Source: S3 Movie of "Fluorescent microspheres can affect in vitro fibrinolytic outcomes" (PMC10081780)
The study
The authors make sparse two-dimensional fibrin networks from purified fibrinogen and thrombin, label them with 20 nm carboxylate-coated fluorescent polystyrene beads, add the fibrin-digesting enzyme plasmin, and film individual fibres to examine how this labelling method relates to what is seen in digestion assays. There are no cells in the sample.

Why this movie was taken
It is one of a set of example time series of individual bead-labelled fibres after plasmin addition. The fibres are suspended across 20 µm wide gaps between ridges of cured optical adhesive. Single grey-scale panel, epifluorescence, 63x oil objective; the signal is bead fluorescence (excited at 553 nm). The fibrin also contains a little Alexa-488 fibrinogen, used to locate fibres at another wavelength. Beads were applied at 4.55x10^9 per µL. Plasmin was added just before imaging began; its concentration is not stated for this movie (1 U/mL in most experiments). One image every 30 s for 1 h at room temperature; clock printed. Scale bar 10 µm.

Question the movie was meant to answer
What happens to the shape, position and attachment of individual bead-labelled fibres during an hour with plasmin?

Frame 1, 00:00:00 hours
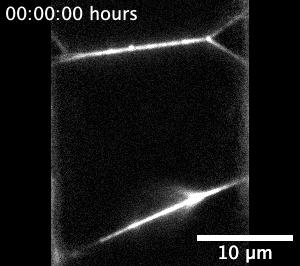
Fibrin fibres, the load-bearing strands of a blood clot, hang here across a gap between two ridges and are about to be digested by plasmin. Thrombin trims fibrinogen into monomers that assemble into half-staggered protofibrils, and these bundle into elastic fibres. Plasmin cuts mainly the coiled-coil connectors between fibrin's globular regions. Other work shows that fibres polymerise under inherent tension, so enough cuts through one cross-section can make a fibre lengthen and sag, or snap and recoil. The experiment asks whether bead-coated fibres still do this. The signal reports beads rather than fibrin, and a dense coat could shield plasmin's cutting sites or bridge protofibrils and hold a cut fibre together.

At time zero both fibres appear intact and anchored. The upper one runs straight between branch points, splitting into two thin strands at one ridge and meeting a side strand near the other. Straight segments meeting at sharp nodes suggest taut strands in force balance. The lower fibre is also straight and carries a bright mass with a hazy halo, probably clustered beads or bundled fibrin partly out of focus. Its signal fades toward one ridge, which may mean fewer beads or a tilt out of focus rather than lost fibrin. No digestion is evident yet.

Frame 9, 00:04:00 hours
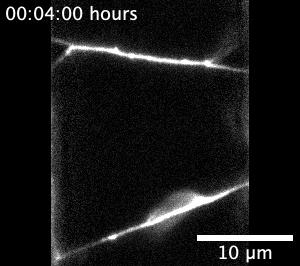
Both fibres are jolted at once, then the upper assembly probably loses one arm to plasmin. At 1:00 the node at one end jumps by more than a micrometre toward its side strand and the other arm there hangs as a loose strand from the ridge. In the same frame the ridge-side half of the lower fibre drops out of focus, leaving a short stump in view and only a faint path beyond it. By 1:30 both connections are continuous again, so the lower fibre sagged or was pushed out of plane rather than parting. Two other fibres in this set also lurch between 0:30 and 1:00, so fluid disturbance after plasmin was added is at least as likely as cutting. The node keeps its new position and the arm meets the ridge about 1 µm further along, so that change lasts.

From 1:30 to 3:00 the network holds nearly still, and cuts may be accumulating unseen. Then the opposite node moves about 2.2 µm toward its lower branch in a minute, while its upper branch bends near the ridge and turns faint; that branch is slack, out of focus or severed. The lower fibre stays put, which favours local yielding this time. The shared fibre smears during one exposure, then settles into a gentle curve, loose enough to fluctuate. The halo keeps changing shape, which favours a mobile slack strand or loop over a static mass.

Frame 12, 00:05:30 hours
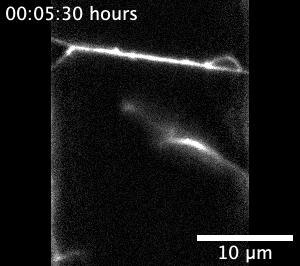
Plasmin has probably now cut the lower fibre all the way through. By 4:30 it has parted in the thin, dim stretch between one ridge and the bright bead spot, leaving a short wobbling stump on that ridge. Thinner fibrin, or a sparser bead coat leaving more cutting sites exposed, could explain why it failed there. The long piece keeps its other anchor and swings over the next minute toward the upper fibre, blurring as it moves out of focus. Its projected length stays about 15 µm, so it pivots rather than recoils; little tension may have remained, or the coat resists shortening. Flow could drive the swing. The halo flips sides at 4:30, as a loose loop would.

The upper fibre's faint branch now looks severed near the ridge: it curls into focus and by 5:30 touches or overlaps the surviving branch. That branch and the main fibre straighten nearly into line, so the upper fibre still carries tension, and its earlier looseness was partial or temporary.

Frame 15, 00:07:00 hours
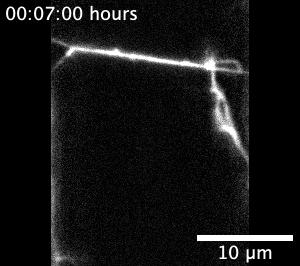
The severed lower fibre has swung about its surviving anchor into the upper fibre and appears to have stuck there, so a strand cut by plasmin has gained a new contact instead of drifting free. Cleaved fibres have been reported to aggregate into thicker ones in other work too (PMC4340865). At 6:00 it crosses beside the upper node, with its bead-rich end projecting 2–3 µm beyond. By 6:30 that end has faded to a haze above the node, probably a free tip swinging out of focus, and a bright knot remains where the fibres cross. The knot persists at 7:00 while the rest of the fibre shifts, which favours adhesion over chance overlap. Exposed fibrin binding sites or bridging beads could hold the contact.

Now in focus, the halo resolves into a slack side strand. It forms an open eye, shows a free hooked end at 6:30, then folds against its partner.

The upper fibre stays straight, so the newcomer pulls on it little. Its severed branch merely flattens, still touching the surviving one, and no further cut is evident.

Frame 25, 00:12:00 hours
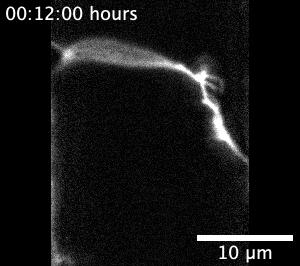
Plasmin has probably cut the upper fibre's last direct link to the nearer ridge, so the fibre is now held there only through the lower fibre that stuck to it. From 7:00 to 11:00 the upper assembly stays straight while the lower fibre's slack eye merely changes shape, consistent with hidden cuts accumulating before abrupt failure. Between 11:00 and 11:30 the surviving branch leaves the ridge, and by 12:00 the node has shifted about 1.5 µm inward and toward the lower fibre's anchor. The two branches remain on the node as a short hooked loop, which places the break near the ridge.

The knot survives this, strengthening the case for real adhesion: it now joins the two fibres into one bridge across the gap. The bead-rich tip pokes out above it at 7:30 and 11:30, so that end is still free. The upper fibre smears over about 1.2 µm at 11:30 and sweeps a lens-shaped blur about 2.5 µm wide at 12:00, so it has lost most of its tension. Its ends are only about 0.5 µm closer, so it slackened without strong recoil, perhaps because little elastic strain remained or the bead coat resisted shortening.

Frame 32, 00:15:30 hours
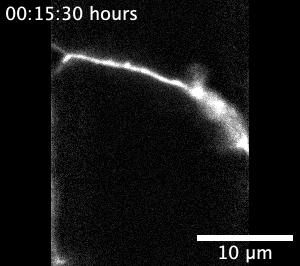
The joined bridge has suddenly loosened in the lower fibre, by a rearrangement of its slack strands or another partial cut. From 12:30 to 15:00 the bridge stays connected and the upper fibre's flutter dies down from about 1.7 to 0.8 µm, leaving a sharp, gently curved line, so it is less free to fluctuate. At 15:30 the lower fibre abruptly loses its kinks and smears into a broad arc, while the adhesion junction drops about 1 µm. The arc now appears to meet the ridge more than 1 µm nearer the upper fibre, but it is blurred there, so a swing of the loose fibre during the exposure could give the same picture as a moved attachment. Plasmin may have cut a short load-bearing strand, leaving a longer one to hold; unfolding of a kink or flow could do it without a cut.

The haze above the knot sharpens into a bead-rich knob on a short stalk, then blurs again, supporting a mobile free tip. The knot's brightness was therefore partly tip overlap, but the junction still joins both fibres. The far node keeps both arms, so the bridge still spans the gap.

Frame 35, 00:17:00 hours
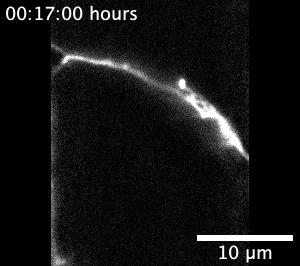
The bridge stays joined, but it is slackening further and is again loose enough to fluctuate. From 15:30 to 17:00 the adhesion junction drifts nearly 1 µm toward the far node, whose two arms hold still, so the upper fibre's ends come roughly 0.5 µm closer. The upper fibre bows a little more, and by 17:00 its stretch beside the junction is dim and smeared, more likely from motion or defocus than from lost fibrin. Plasmin may be weakening the bridge, but no new break is visible.

The lower fibre settles from its smear into two strands around small openings, still sharing a path to the ridge. The kinked shape it had before 15:30 does not return, so its strands have rearranged. Its free tip swings toward the far node and sharpens into a bead-rich knob, trailing a thin strand that joins the outer side of this bundle. Beads or refolded fibrin could be holding the strands together.

The apparent ridge contact moves a little over halfway back by 16:00 and nearly all the way by 17:00, so the displacement at 15:30 was mostly a swing of the loose fibre rather than a new attachment.

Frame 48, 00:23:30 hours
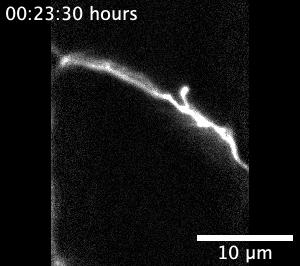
The bridge still spans the gap on a slack upper fibre that now flickers between sharp and smeared, as a loose strand does when it moves by different amounts in successive exposures. It is a thin line at 17:30–19:00, so the dimming beside the junction at 17:00 was transient motion or defocus, not lost fibrin. At 19:30 it smears over 1.3–1.7 µm, is nearly sharp again at 20:00, and alternates from then on, ending as a band about 1.2 µm wide. The far node blurs along with it, yet both of its arms stay visible, so nothing shows an arm being cut there; plasmin may still be thinning them.

The lower fibre's strands swing once more at 17:30, briefly repeating the broad arc and displaced ridge contact of 15:30, and recover by 18:30. Afterwards that contact creeps away from the upper fibre by about 0.5 µm. The whole field drifts slowly in the same direction, so only part of this is loosening, slipping or flow. The bead-rich tip repeatedly folds against the bundle and swings out again, so that part is mobile. The bundle's openings come and go, visible at 21:00 and 22:30 and closed at 23:30, so this is overlap or transient contact rather than a lasting seal.

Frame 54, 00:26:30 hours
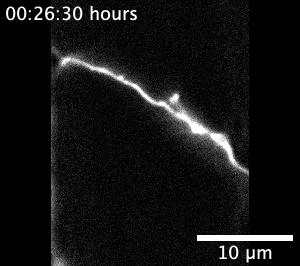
The bridge remains slack but unsevered, with no new cut evident, so any cleavage by plasmin here has not yet parted the strand carrying the beads. The upper fibre smears to varying degrees until 26:00, most at 24:30 beside the junction, then sharpens at 26:30 into one continuous, gently rippled line about 0.7 µm wide. Its earlier broadening was therefore movement or defocus, not swelling or loss of fibrin. The far node barely moves and both its arms are still visible, so the bridge keeps its double hold on that ridge.

The bundle wanders back and forth by 0.5–0.8 µm between exposures, for example between 24:30 and 25:00 and again at 26:30. That back-and-forth fits a compact, bead-rich segment swinging on loose connections at both ends, rather than a step of yielding at one anchor. The upper fibre ripples rather than shortening smoothly, as a loose, weakly recoiling strand would.

The bead-rich tip folds in and re-emerges on a faint stalk. Small openings reappear beside it at 25:00–26:00, so strands that looked fused at 23:30 were at least partly just overlapping.

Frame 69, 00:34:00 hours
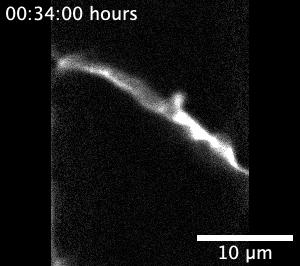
The bridge still holds at both ridges, but the upper fibre is moving more widely, or drifting out of focus, without visibly parting. It is a thin line of about 0.7 µm until 28:00, smears at 28:30, and then alternates between narrower and broader frames. It is fairly narrow at 29:30 and 32:00 and reaches about 2 µm at 32:30, but it no longer quite returns to its sharpest state. The smear is wider on the side of the adhesion junction than beside the far node, as expected if the junction, hung on the loose bundle, yields more than the arms on the ridge. Plasmin may have lengthened the fibre by cutting some of its protofibrils while other protofibrils, or the bead coat, keep it connected. Its total bead signal does not fall while it dims, so the beads are spread over a wider band rather than lost.

The lower fibre's bundle becomes more compact, probably because loose strands overlap or come into focus. Its part nearest the ridge smears at 31:30, then sharpens, so it remains mobile. The bead-rich tip stands out on a short stalk in most frames.

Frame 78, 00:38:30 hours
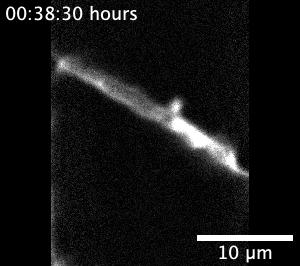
The bridge remains slack and connected at both ridges, with no new break, so any further cutting by plasmin is still sub-critical for the strand carrying the beads. The upper fibre loses its bowed shape by 35:00 and ends nearly straight on average. It stays smeared over 1–2 µm, so straightening is not renewed tension. At 35:30 it sharpens near the far node and the adhesion junction while a dim bulge remains between them, then broadens again, most at 38:00. That reversal fits a loose strand fluctuating between two held points better than swelling or permanent fraying into protofibrils.

Mainly after 37:00, the junction and adjoining bundle shift about 0.7 µm toward the lower fibre's side. The far node and the lower fibre's ridge contact barely move, so the bundle probably swung through its own slack; flow or local loosening could drive this. The bead-rich tip bends into a hook, blurs and reappears, remaining mobile yet tethered.

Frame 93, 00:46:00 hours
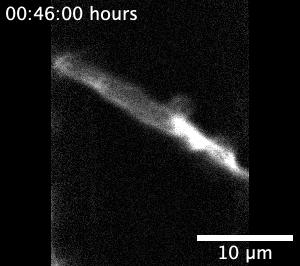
The bridge still spans the gap, with no new break. If plasmin is still cutting, the cuts have not severed the load path, or beads and uncut protofibrils are holding it together. The upper fibre is usually a band up to about 2 µm wide, but it narrows to 1.2–1.3 µm at 42:30 and 45:30 before spreading to about 2.3 µm at 46:00. Such reversals show a loose fibre moving by different amounts, not fibrin swelling or fraying for good. A narrower, brighter stretch roughly a third of the way from the far node persists, so the fibre probably moves less there, perhaps because it is bead-rich or stiffer.

The bead-rich tip follows a similar rhythm: it is a knob at 39:30, 42:30 and 45:30 and only haze at 43:00, 44:30 and 46:00. The bundle's outline also tends to soften in the broad frames. The joined bridge may therefore swing as one piece, though small focus shifts could blur all its parts together.

At the far node the two short arms can no longer be told apart from about 41:30, and the fibre seems to run almost straight into the ridge. They may have shortened or merged, but slow drift of the field toward that edge and defocus could also hide them.

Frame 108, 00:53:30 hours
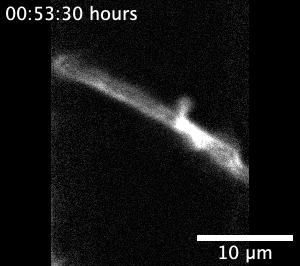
The bridge stays slack but unbroken, so nearly an hour of plasmin exposure has not cut the load path at either ridge. The upper fibre alternates between about 1.4 and 2.1 µm wide, narrower at 47:00 and 49:30 and broader at 49:00 and 53:00, but it no longer sharpens into a line. The junction moves less than 0.5 µm, so the extra breadth at 46:00 was a passing fluctuation or defocus rather than release of the junction. The far node's arms remain unresolved, so it is unclear whether one strand or two hold that ridge.

The bead-rich tip re-emerges on its stalk, is a sharp knob at 47:30, 49:00 and 50:00, fades to haze by 51:30–52:00 and returns, confirming that it never detached.

The lower fibre's ridge-side stretch now looks looser: it smears at 50:00, partly recovers, then broadens and dims at 53:30, including the thin strand at the ridge. The tip is sharp at 50:00 while this stretch is smeared, so whole-field focus loss alone cannot explain it. Local swinging or tilt is more likely, perhaps as plasmin weakens strands there, but no break shows and the compact bundle holds together, possibly through bridging beads.

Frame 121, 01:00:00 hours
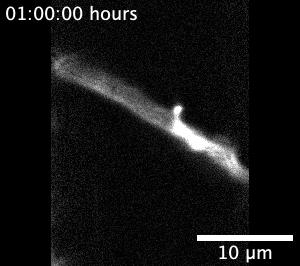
The bridge ends the hour slack but still spanning both ridges, with no visible parting of its load path since the ruptures in about the first 12 minutes. The upper fibre stays a dim band, usually about 2 µm and up to 2.4 µm wide, and never narrows below about 1.8 µm. It is probably a loose strand fluctuating between its attachments, with some defocus. Its total bead signal has not fallen, so the dimness means beads spread over a wider band rather than beads lost. The bead-rich tip stays tethered, blurring at 55:00, 57:30 and 59:00 and sharpening between.

The lower fibre's ridge-side stretch brightens and dims without parting, so its loosening at 53:30 looks like passing motion or defocus rather than progressive weakening.

Why cutting stalled is unresolved. In an earlier single-fibre study, fibres that had lengthened and lost tension stayed uncut for 24 hours, and fresh plasmin did not cut them (PMC4340865), so slackness itself may protect this bridge. Beads could also shield cleavage sites or bridge cut protofibrils, or plasmin may have lost activity. Since the signal reports beads, the surviving bridge does not prove the fibrin beneath is intact.

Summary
Fibrin fibres are elastic bundles of protofibrils, and plasmin cuts them; enough cuts through one cross-section should make a tensed fibre snap or sag. Here the beads report the fibre's path, not its integrity. Two straight, anchored fibres began the hour. Both were jolted at 1:00, perhaps by fluid movement after plasmin addition, and one node of the upper fibre kept its new position. Its other node shifted about 2.2 µm between 3:00 and 4:00, probably as an arm yielded. The lower fibre parted at 4:30 in a thin, dim stretch near one ridge, pivoted on its other anchor and stuck to the upper fibre by 6:30–7:00. One upper branch looked severed by 5:00–5:30, and the other left its ridge by 11:30, so the stuck lower fibre became part of a single slack bridge. No later rupture was visible. The upper part flickered between a sharp line and a smear until about 28:00, then broadened gradually to a band about 2 µm wide, probably from fluctuation with some defocus. Its total bead signal did not fall. A compact bundle and tethered tip persisted to 60:00. Plasmin is the likely cause of the breaks, but this movie has no plasmin-free comparison.

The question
The movie answers this partly. Shape and attachment clearly changed: both fibres lost ridge contacts within about 12 minutes, went from straight to slack, and became one bridge that still spanned the gap at the end (0:00, 4:30, 7:00, 11:30, 23:30, 60:00). Position changed mostly by swinging and bowing; the upper fibre's ends moved only about 1 µm closer, without strong recoil. Neither fibre visibly disappeared. The frames do not show whether beads caused this persistence, because there is no unlabelled or differently labelled fibre, and they cannot show whether fibrin beneath the beads was digested. Flow, focus changes and a slow drift of the whole field by nearly 1 µm limit the reading of the early jolt, the late smearing and the small late shifts at both ridges (1:00, 38:30, 60:00).

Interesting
1. The severed lower fibre adhered to its neighbour and then carried the bridge. Cleaved fibres have been reported to aggregate in other work (PMC4340865), and such contacts could preserve connectivity in a clot being digested. Adhesion is fairly certain; its cause is not. Vary bead dose, and block fibrin knob–hole binding with GPRP peptide.

2. The visible breaks fell in thin, dim strands near the ridges, while bright segments survived. Thinner fibres were more likely to be cut through in an earlier study (PMC4340865), but dense beads may also shield sites, or stress may concentrate near anchors. Confidence is low with so few breaks. Map break sites against Alexa-488 fibrin and bead signal across many fibres.

3. The released fibres barely shortened, and the bridge stayed slack for over 45 minutes. Fibres that lengthened and lost tension resisted even fresh plasmin in that study (PMC4340865), so lost tension could stall cutting; those fibres were bead-labelled too, so bead cross-bridging is not excluded. Another fibre in this set, at the same bead dose, did snap and recoil, so beads do not always prevent it. The slackness is fairly certain, its cause open. Cut fibres by laser without plasmin at several bead doses, image faster, and re-stretch the survivors with plasmin present.

